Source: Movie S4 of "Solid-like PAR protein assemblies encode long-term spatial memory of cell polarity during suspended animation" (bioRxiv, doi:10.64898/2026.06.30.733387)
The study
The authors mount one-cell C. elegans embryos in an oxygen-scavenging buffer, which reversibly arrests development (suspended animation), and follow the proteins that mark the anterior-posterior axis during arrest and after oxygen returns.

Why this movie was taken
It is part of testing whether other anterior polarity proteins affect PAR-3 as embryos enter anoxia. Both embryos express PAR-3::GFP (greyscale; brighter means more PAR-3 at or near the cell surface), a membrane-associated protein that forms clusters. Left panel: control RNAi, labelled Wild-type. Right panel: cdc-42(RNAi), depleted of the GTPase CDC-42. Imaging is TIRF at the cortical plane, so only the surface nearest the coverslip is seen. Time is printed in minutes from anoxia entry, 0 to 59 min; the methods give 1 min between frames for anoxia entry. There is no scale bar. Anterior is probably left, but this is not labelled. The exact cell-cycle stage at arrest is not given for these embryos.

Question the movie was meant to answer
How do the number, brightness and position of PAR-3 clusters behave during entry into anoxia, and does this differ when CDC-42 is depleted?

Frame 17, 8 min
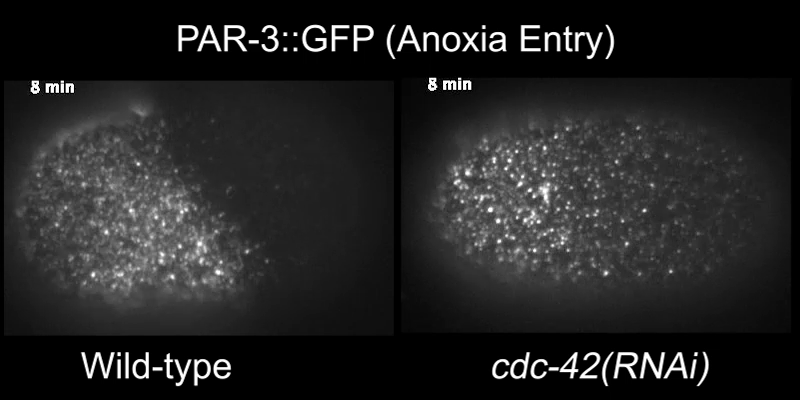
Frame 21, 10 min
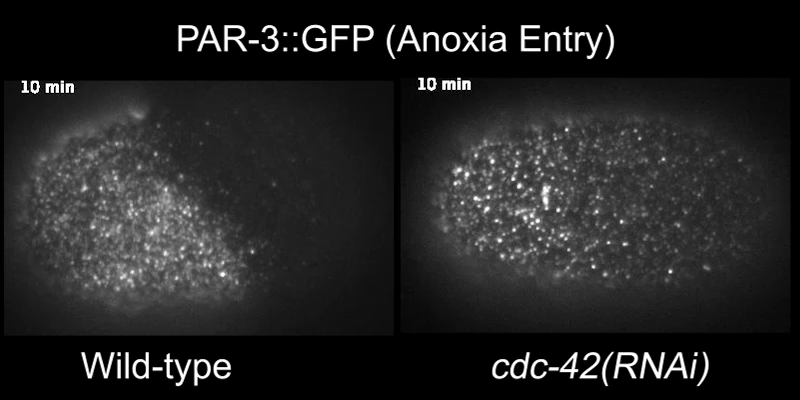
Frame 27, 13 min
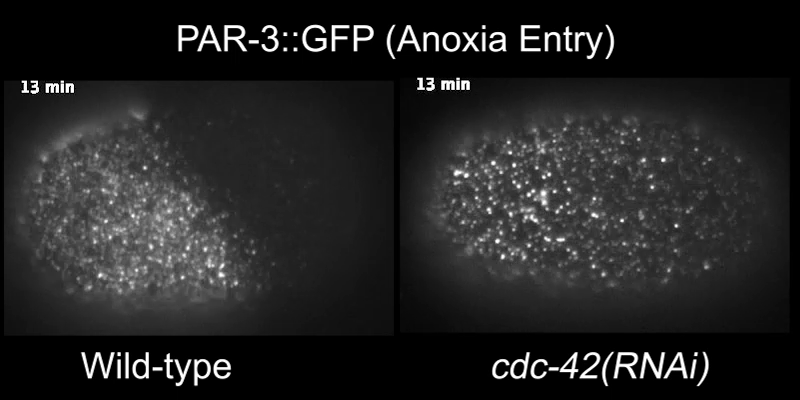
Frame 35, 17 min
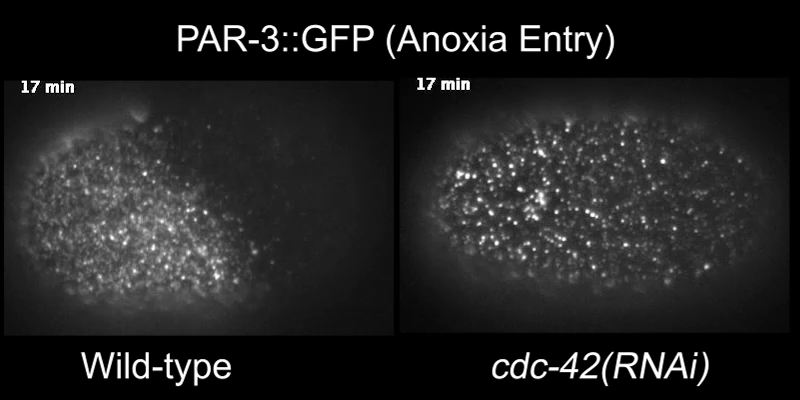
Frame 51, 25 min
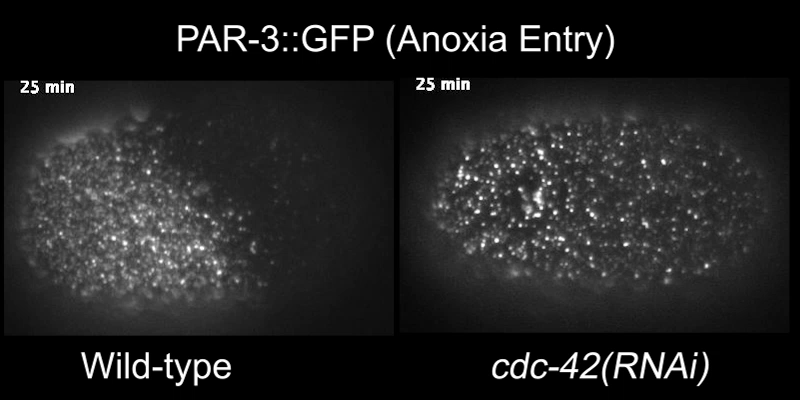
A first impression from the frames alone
PAR-3 clusters coarsen during anoxia on a cortex that has almost stopped moving. Seen: from about 8-10 min without CDC-42, and from about 17 min in the control, fine spots and haze give way to fewer or more distinct bright clusters separated by darker membrane. Recognisable clusters keep their positions meanwhile. Established: PAR-3 cluster growth is usually discussed together with cortical tension, flow and cell-cycle kinases. Inference: clusters may grow by capturing PAR-3 from diffuse or small pools once opposing phosphorylation weakens, so oligomerisation would be a low-energy default that ATP-dependent disassembly normally limits. The control starts later and stays finer, so CDC-42 or its active PKC-3 pool may slow the process.

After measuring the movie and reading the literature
Polarity protein clusters coarsen and freeze without oxygen
As worm embryos run out of oxygen, PAR-3 spots on the cell surface first partly disperse, then re-form as more distinct and increasingly immobile clusters over about an hour, which the source paper already reports as a main result.

PAR-3 marks the front half of the one-cell worm embryo by forming clusters on the membrane. The first reader saw these clusters coarsen during oxygen loss on a nearly still surface, and guessed that clustering is a low-energy default normally held back by ATP-dependent disassembly, and that CDC-42 may slow it.

Nothing in this movie tests cause: it has no ATP readout, no kinase perturbation, no unrelated membrane marker, and only one CDC-42-depleted embryo.

Coarsening is real but not one-way. In 4 of 4 embryos filmed at the cortex, cluster contrast rises from an early minimum, 1.4- to 3.0-fold by an hour. The CDC-42-depleted embryo starts with large, partly saturated clusters, disperses them by 6 min and only regains its starting contrast. In the control of the same movie the net gain is 1.23-fold, and none is clear once divided by mean brightness. Control clusters do not become fewer. Part of the darkening of the depleted anterior coincides with PAR-3 appearing in the posterior.

Stillness comes later than stated. Between 12 and 22 min only 28% and 41% of spots keep their place; between 30 and 56 min, 76% and 62% do. Clusters grow mainly while they are settling, and fixed clusters brighten only modestly. Focus is an unlikely cause because spot width is constant, but it cannot be excluded with these channels.

The energy-dependence idea fits the data and is the authors' own. They report that cluster number and size rise over the first hour, that the network relaxes into clusters when energy is withdrawn, and that energy normally destabilises clusters. They tracked and bleached clusters and tested oligomerisation mutants. A supplementary movie is titled for the growth. They call the mechanism speculative. The early dip is probably mitotic disassembly continuing until arrest, described for late-arresting embryos; this is inference.

Whether CDC-42 slows growth cannot be told here. In raw contrast the half-rise is the same with and without it (26 min against 26, 28 and 26). Relative to mean brightness the depleted embryo is earlier (16 against 29, 28 and 26), but that mean is falling as PAR-3 moves to the posterior. The paper reports stronger PAR-6 clusters after CDC-42 depletion, and plots posterior PAR-3 cluster counts, but I found no anterior PAR-3 growth curve for this comparison.

Verdict: a real process, loosely described, already central to the source paper.

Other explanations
1. Focus or TIRF-depth drift (about 5%). Against: spot width constant, control posterior background stable, growth repeats in S2 and S3. Not excluded: no unrelated membrane marker exists in these movies. PAR-6 in S3 is not a clean control: its raw contrast also rises 2.18-fold, though relative to mean it ends below its start (0.76), and its display brightness changes in steps.
2. Less motion within an exposure makes spots crisper (about 5%). For: persistence and contrast rise together. Against: spots were bright and sharp at frame 1 while moving.
3. Merger by flow (about 5%). For: one central aggregate in the depleted embryo. Against: number stays roughly constant.
4. Ripening, small clusters feeding large ones. For: dim control spots fade after 30 min (0.68). Against: dim spots brighten in the depleted embryo (1.29). Regression to the mean limits both; unresolved refinement of the main explanation.

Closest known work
Nearest: the source preprint 10.64898/2026.06.30.733387 (opened). Same growth, same immobilisation, same explanation. Left over: anterior PAR-3 growth kinetics with and without CDC-42, which one embryo cannot settle.
PMC11383301 (opened, passages): PAR-3 oligomer size falls in maintenance phase; CDC-42, PAR-6 and PKC-3 support PAR-3 recruitment. Oxygen normal.
PMC5563072 (opened, passages): clustered PAR-3 state against diffuse CDC-42 state; clustering index differs between establishment and maintenance. Oxygen normal.
PMC7211019 (abstract only): Par complex condensation in fly neuroblasts, cell-cycle dependent.
Dickinson et al. 2017 (PLK-1 and PAR-3 oligomers): known only through the source paper, not opened.

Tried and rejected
Net coarsening from frame 1 in the depleted embryo: not seen in raw contrast. Fewer clusters in the control: rejected. Equal consolidation pace with and without CDC-42, which I first favoured: does not survive division by mean brightness. PAR-6 as a focus control: rejected as unclean. Focus sharpening: not supported by spot width. Ripening: embryos disagree. Following single spots before 20 min: not possible at 1-min frames. Posterior as a strict negative control: rejected, weak contrast rises there too.

